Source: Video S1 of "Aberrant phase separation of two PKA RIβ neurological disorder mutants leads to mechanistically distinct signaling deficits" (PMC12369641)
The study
The authors examine RIβ, a brain-specific regulatory subunit of cAMP-dependent protein kinase (PKA). They ask how the normal protein is organised inside cells, and how two mutations linked to neurological disorders affect it and PKA signalling.

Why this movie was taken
It is part of the basic description of normal RIβ in living cells. The text cites Video S1 for HEK293T cells overexpressing RIβ fused to the fluorescent protein GFP2; no mutation or drug treatment is mentioned for it. There is one panel in greyscale, where brightness reports the tagged RIβ. No separate marker for nucleus or membrane is described. The file's own caption gives no details. The printed clock runs from 00:00 to 20:00 over 41 frames; no unit is printed. Read as minutes:seconds, this is one frame every 30 s, which matches the interval given in the methods for time-lapse imaging, but the unit is not confirmed. Scale bar 10 µm.

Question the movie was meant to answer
How is tagged RIβ distributed in living cells, and does that distribution change over time?

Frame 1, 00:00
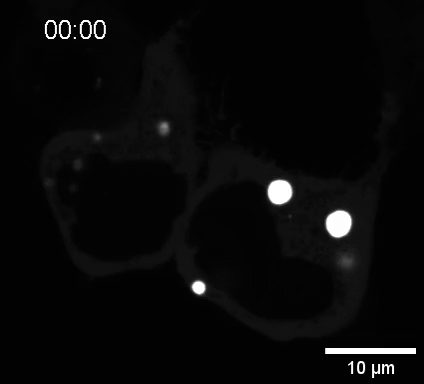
PKA normally rests as a holoenzyme: a dimer of regulatory subunits holds two catalytic subunits inactive until cAMP binds the regulatory subunits and unleashes the kinase. Where the regulatory subunit sits therefore helps set where PKA can signal. Here HEK293T cells overexpress the brain-specific subunit RIβ fused to GFP2, and the movie asks whether its distribution is stable over time.

At the start RIβ already exists in two pools. A dilute pool fills the cytoplasm of both cells as a faint haze of similar strength, while a second is packed into bodies far brighter than that haze. The right-hand cell holds two nearly round bodies almost 3 µm across, one beside the large dark region and one deeper in the cytoplasm, plus a 1.5 µm body in the thin peripheral rim. Its dim, blurred spot is probably another body out of focus. The left cell has only small, weak puncta. The large dark regions are probably nuclei; RIβ-GFP is also scarce in the nuclei of fixed HEK293a cells (PMC13080237).

Other work gives no single expectation for such bodies. RIβ-GFP formed droplet-like puncta in HEK293a cells with extra catalytic subunit (PMC13080237), yet normal RIβ with another tag stayed diffuse in HEK293T cells (PMC11531844). In MIN6 cells, new RIα puncta behaved as liquids while large pre-existing ones seemed gel-like (PMC12289088). Roundness alone does not separate liquid, gel, aggregate or protein-filled vesicle; fusion, relaxation or exchange would tell more. Overexpression may also promote assembly.

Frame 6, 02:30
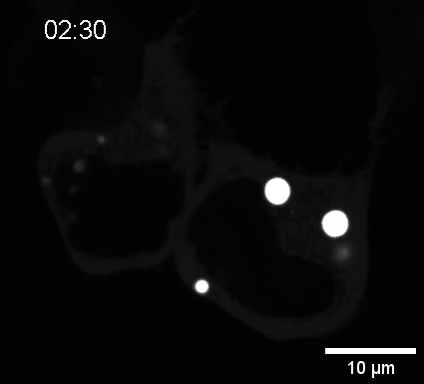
RIβ keeps the same two-pool arrangement through this interval: the three bright bodies of the right cell neither merge nor split nor dissolve, and the cytoplasmic haze remains. The bodies end within half a micrometre of where they began. The two large ones move in roughly the same direction as the nearby cell margin, which draws inward by up to about 0.7 µm, so they are probably carried by the cytoplasm as the cell changes shape. Their outlines waver slightly between oval and round, which would suit a deformable body, but movement during scanning or a changing focal slice could do the same. Their cores look saturated, so gain or loss of RIβ inside them cannot be judged.

In the left cell, the brightest punctum holds until 01:30, then fades to a diffuse smudge by 02:30. Its neighbours persist, which argues against general bleaching. It probably left the focal plane, although local dissolution is possible. So far nothing separates liquid from solid.

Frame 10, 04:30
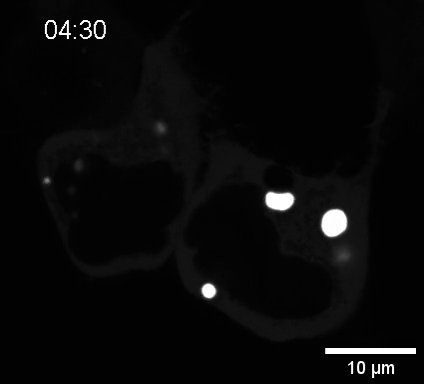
The large RIβ body beside the nucleus is being deformed by its surroundings, the first clear sign that it is soft. It stayed nearly round until 04:00. By 04:30 its centre has moved inward by almost 1 µm and it has become a shallow cup, about 3 µm wide and 2 µm high, its hollow facing a new RIβ-free compartment of similar width at the cell margin. That compartment arrives whole within one frame, is almost as dark as the space outside the cell, and already has a faint, thin RIβ rim on its outer side. The cell has therefore probably closed its membrane around a gulp of fluid, as when ruffles fold over to make a macropinosome, and the new compartment pushes on the RIβ body. An inward fold of the surface, or an unlabelled neighbour's bulge, could look similar. A rigid aggregate should resist such indentation, whereas a liquid droplet, soft gel or flexible vesicle could yield. Rounding up once released would favour a liquid or elastic body. The body's cross-section falls by about a sixth, so some RIβ was probably squeezed out of plane.

Its partner flattens slightly on one side, and the small body slides almost 1 µm along the peripheral rim. In the left cell, one punctum fades while others sharpen, which suits focal movement better than dissolution.

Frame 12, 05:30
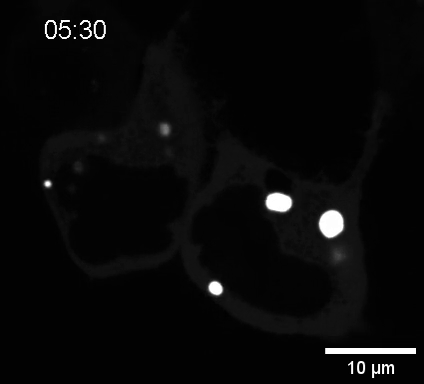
The indented RIβ body beside the nucleus is squeezed flatter still and then springs partly back, so its deformation was at least partly reversible. At 05:00 it is at its thinnest, about 1.9 µm against 3.2 µm wide. By 05:30 the face toward the RIβ-free compartment bulges outward, the body thickens to about 2.1 µm and its width drops to 2.9 µm. The compartment looks smaller and more angular, so it probably presses less. A clearer rim of RIβ-filled cytoplasm now separates it from the outside, which favours a sealed internal vacuole, probably a macropinosome, over a neighbouring cell's bulge. Surface tension in a viscous liquid could drive the regained convexity within one frame. Elastic recoil of a gel or vesicle, or a changed focal slice, would look similar, and the body is still oblong, so liquidity is not proven.

The right cell's outer margin draws in by about 1 µm. The small body travels roughly 0.8 µm as the nuclear edge shifts the same way, suggesting carriage with the cell rather than independent transport. In the left cell, two puncta brighten and a faint one appears while others dim, again fitting focal movement, although local RIβ accumulation is possible.

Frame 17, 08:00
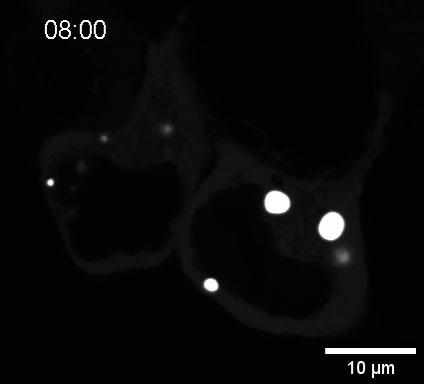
The RIβ body beside the nucleus keeps rounding up as the pressure on it seems to ease. It thickens gradually from about 2.1 to 2.6 µm while staying near 2.9 µm wide, as the neighbouring RIβ-free compartment shrinks steadily from about 5 µm² to a remnant near 1 µm² inside an unbroken rim of cytoplasm. Such shrinkage is what a sealed macropinosome losing fluid would do, though drifting out of plane could contribute. Full recovery takes minutes, and because the body rounds as the compartment shrinks, the pace probably reflects slow release rather than the body's own viscosity. This strengthens the case for a soft body with surface tension or elasticity, but still does not separate liquid from gel or vesicle. Its larger cross-section could come from redistribution out of plane or a focal shift, so it need not mean RIβ was recruited.

The blurred spot brightens until about 06:30–07:00, then dims, probably a body drifting through focus. The small body slides about 0.6 µm along the rim. No bodies fuse, and the two large ones stay more than 3.5 µm apart, so fusion is untested here.

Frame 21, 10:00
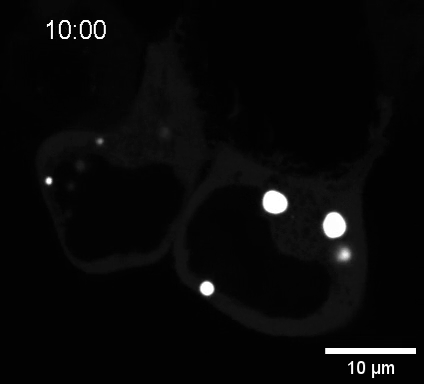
The RIβ body beside the nucleus is dented again and smooths out, now on a scale smaller than the body itself. A notch under 1 µm wide appears at 09:00 on its margin-facing side, persists at 09:30 and is nearly gone by 10:00. The remnant of the shrunken compartment, still about 1 µm² of RIβ-poor space, lies only about half a micrometre away on that side, so it or something attached to it is the likeliest presser. Healing within roughly one frame fits surface tension, though elastic recoil or a shifting focal slice remains possible.

The second large body becomes briefly pear-shaped at 08:30, then narrows from about 2.8 to 2.5 µm. Its cross-section drops by about a sixth, so part of this is probably tilt or movement out of plane. Its blurred neighbour is brightest at 10:00, but was dim at 09:00 when the large body was already narrow, so RIβ transfer between them is unsupported. The small body changes from oval to round and slides about 0.6 µm as the adjacent nuclear edge shifts similarly.

In the left cell, one punctum almost vanishes at 09:30 and returns at 10:00, favouring focal movement, while another fades steadily, leaving dissolution possible. No bodies fuse.

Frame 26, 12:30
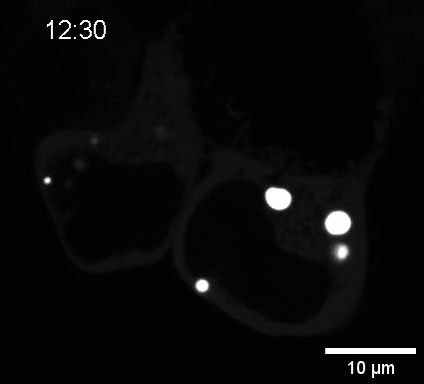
The second large RIβ body now shows the same softness as its partner, passing from pointed to round. At 10:30 it is egg-shaped, about 2.9 µm long and 2.5 µm wide. By 11:00 the tip has blunted, and by 11:30 it is nearly circular. Its cross-sectional area changes little, so reshaping fits better than a simple focal shift, though an irregular body could also have rotated. Surface tension would explain the rounding, as would elastic recoil. By 12:30 it broadens along the other axis, which relaxation alone would not do, so the cytoplasm is probably still pushing on it.

The body beside the nucleus is dented again on its margin-facing side at 11:00, smooths, and is dented once more at 12:30. A small RIβ-poor space still lies between that face and the cell margin and is larger at 12:00–12:30, so it is probably what indents the body. Just outside, thin membrane folds or protrusions filled with the dilute pool grow longer and curlier from about 11:00, so this stretch of surface is actively ruffling and may keep supplying or moving such compartments.

The blurred body dims until 11:00, then sharpens beside the second large body, as expected for drift through focus. The two stay separate, so fusion remains untested. In the left cell, one punctum fades and partly returns.

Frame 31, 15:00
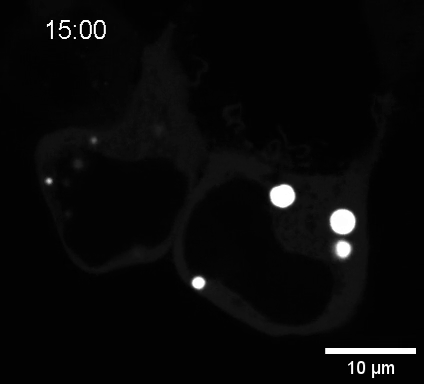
The RIβ body beside the nucleus rounds up again. Its margin-facing notch persists at 13:00, becomes shallow by 13:30 and is nearly gone by 14:00, and the body stays close to round through 15:00. This took about three frames, against roughly one for the earlier notch, so recovery probably depends partly on how quickly the neighbouring object withdraws. Its partner also goes from slightly broad to almost circular, about 2.8 µm across. Two bodies tending toward circles suggests surface tension, but elastic recoil still fits.

The formerly blurred body sharpens and its section widens toward 1.7 µm, as expected if it rises into focus; RIβ recruitment is possible but unproven. It lies under 1 µm from the second large body without fusing. They may never have touched, so this does not argue against liquidity.

Both large bodies drift about 0.6 µm in similar directions, probably carried by cytoplasm. The haze persists and also outlines thin, changing protrusions at the cell margin, so the dilute pool reaches there too.

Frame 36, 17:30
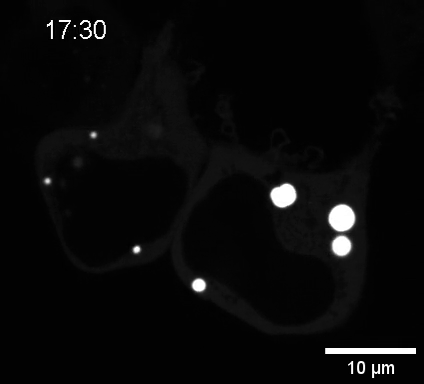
Something keeps the RIβ body beside the nucleus out of round for longer than before. A slight shoulder on its margin-facing side, already present at 15:00, deepens into a notch by 16:00 and persists through 17:30, giving two unequal lobes. A freely relaxing liquid with its earlier recovery speed should have smoothed this, and the dilute haze shows why it does not: an RIβ-poor compartment of 1–2 µm² sits in the notch throughout and is, if anything, larger by 17:30. It is probably a vacuole or macropinosome from the ruffling margin beside it, held against the body. A second body joining from another plane is less likely, because the body's cross-section stays near 5.9 µm². A stiffer region remains possible, and no fusion or fission is visible.

The formerly blurred body becomes sharp and round as its section widens from about 1.7 to 2.1 µm, again favouring entry into focus over growth. Its centre stays about 3 µm from the second large body's as both shift together by roughly 0.4 µm; the narrow gap never closes.

In the left cell, a smudge in the lower rim becomes a sharp punctum between 16:30 and 17:00, and two others dim and recover at different times. This suits focal movement, although rapid RIβ accumulation at the new punctum remains possible.

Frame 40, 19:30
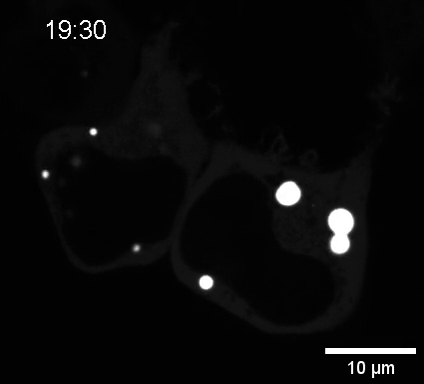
Two RIβ bodies in the right cell now appear to join, giving the fusion test that was missing. The second large body and its smaller neighbour stay separate until 18:30, then close in. A thin gap remains at 19:00, and by 19:30 a neck about 1.3 µm wide joins them, with their centres about 2.5 µm apart, down from 3 µm. Rigid aggregates could stick together but should not readily form such a broad neck, so surface tension is probably drawing RIβ-rich liquid into the junction. Saturation may exaggerate the neck, and protein-filled vesicles can also fuse; relaxation into one sphere would be stronger evidence of coalescence.

The body beside the nucleus loses its notch from 18:30 and is almost round by 19:30. The RIβ-poor compartment that filled the notch stays where it was, while the body slides about half a micrometre away from it, so removal of a pressing object is the simplest explanation. This argues against the incipient splitting of a two-lobed body, and the unchanged cross-section gives no sign that a second body was absorbed. Meanwhile the cytoplasmic haze persists, so RIβ's dilute pool coexists with bodies that are rearranging.

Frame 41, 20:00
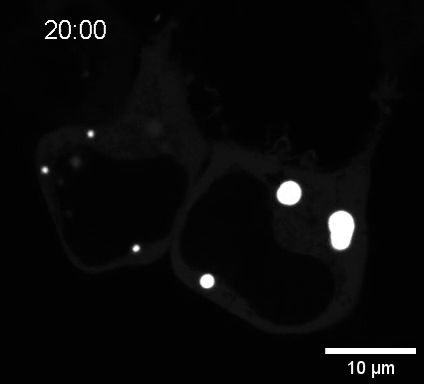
The two joined RIβ bodies are flowing into one, which confirms the fusion that began at 19:30. The neck widens from about 1.3 to 2.4 µm, nearly as broad as the smaller lobe, while the pair shortens from about 5.0 to 4.3 µm and its cross-sectional area stays similar. Surface tension in a viscous, liquid-like body would produce this. Rigid aggregates that had merely stuck together would keep their outlines, and elastic recoil alone would not merge them. Saturation or a focal shift is a poor explanation for widening and shortening together. The fused body is still pear-shaped when the movie ends, so relaxation takes longer than one frame. Protein-filled vesicles could also fuse and round up; a membrane marker would help exclude them.

The body beside the nucleus becomes almost circular. Overall, overexpressed RIβ keeps a dilute cytoplasmic pool alongside persistent bodies that deform, round up and coalesce. This supports condensates, but does not show exchange between pools or effects on PKA activity.

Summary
PKA's regulatory subunits restrain its catalytic subunits until cAMP binds, so their location helps set where PKA can signal. Throughout the movie, overexpressed RIβ occupies two pools: a dilute cytoplasmic haze, largely excluded from the probable nuclei, and much brighter bodies. The right cell holds bodies up to about 3 µm across; the left cell holds only small puncta, several of which fade and return, probably by moving through focus.

An RIβ-free compartment, probably a macropinosome closed off at the ruffling cell margin, appears within one frame at 04:30 and indents the body beside the nucleus, which rounds up over several minutes as the compartment shrinks. Smaller notches come and go from 09:00 to 14:00, and a longer-lasting one (about 16:00–18:00) holds an RIβ-poor compartment until the body slides away and rounds by 20:00. The second large body also rounds up (10:30–11:30). A neighbour sharpens beside it, remains separate at 19:00, is joined by a neck at 19:30, and is merging into a pear shape at 20:00. This behaviour fits soft, probably liquid-like condensates whose shape reflects surface tension and pushing by neighbouring compartments and cytoplasm.

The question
Tagged RIβ is distributed as a diffuse cytoplasmic pool plus discrete, mostly round bodies, and the movie shows this clearly from 00:00 to 20:00. The two-pool arrangement persists, while the bodies move, deform, recover (05:00–08:00) and fuse (19:00–20:00). Distribution therefore changes in detail but not in overall pattern.

Whether the bodies are liquid condensates is answered only partly. Fusion with neck widening is the best evidence, but there is one well-resolved event, still unfinished at the end, and fusing vesicles are not excluded. Saturated cores and a single focal plane hide exchange and growth; in MIN6 cells, large pre-existing RIα puncta exchanged slowly and seemed gel-like (PMC12289088), so exchange cannot be assumed. The movie cannot address endogenous RIβ, PKA activity or the mutations.

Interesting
1. The left cell has small puncta and the right cell large bodies, yet their haze is similarly dim. Above a saturation concentration, extra RIβ might enter bodies rather than the dilute pool. A third, far dimmer cell also has a few puncta, which a single threshold would not predict unless that cell lies out of focus. Confidence is low with few cells and one plane. Test: measure haze and total body volume across many cells, in 3D with unsaturated exposure.

2. The body beside the nucleus yields repeatedly on its margin-facing side, where RIβ-poor compartments lie (04:30, 09:00, 16:00–18:00). Softness is fairly certain; that these compartments do the pressing is likely, and that they are macropinosomes is probable for the first and a guess for the rest. A second body fusing there is unlikely, as the cross-section stays constant. Test: fast 3D imaging with a membrane marker and fluid-phase dextran.

3. The small rim body shifts back and forth by up to about 2 µm. It moves with the nuclear edge from about 04:00 to 12:00, but before and after that it slides about 1 µm while the edge stays nearly still. Passive carriage therefore explains only part of its travel; cytoplasmic flow or microtubule tethering is possible. Test: track it against nuclear and microtubule labels, with and without nocodazole.

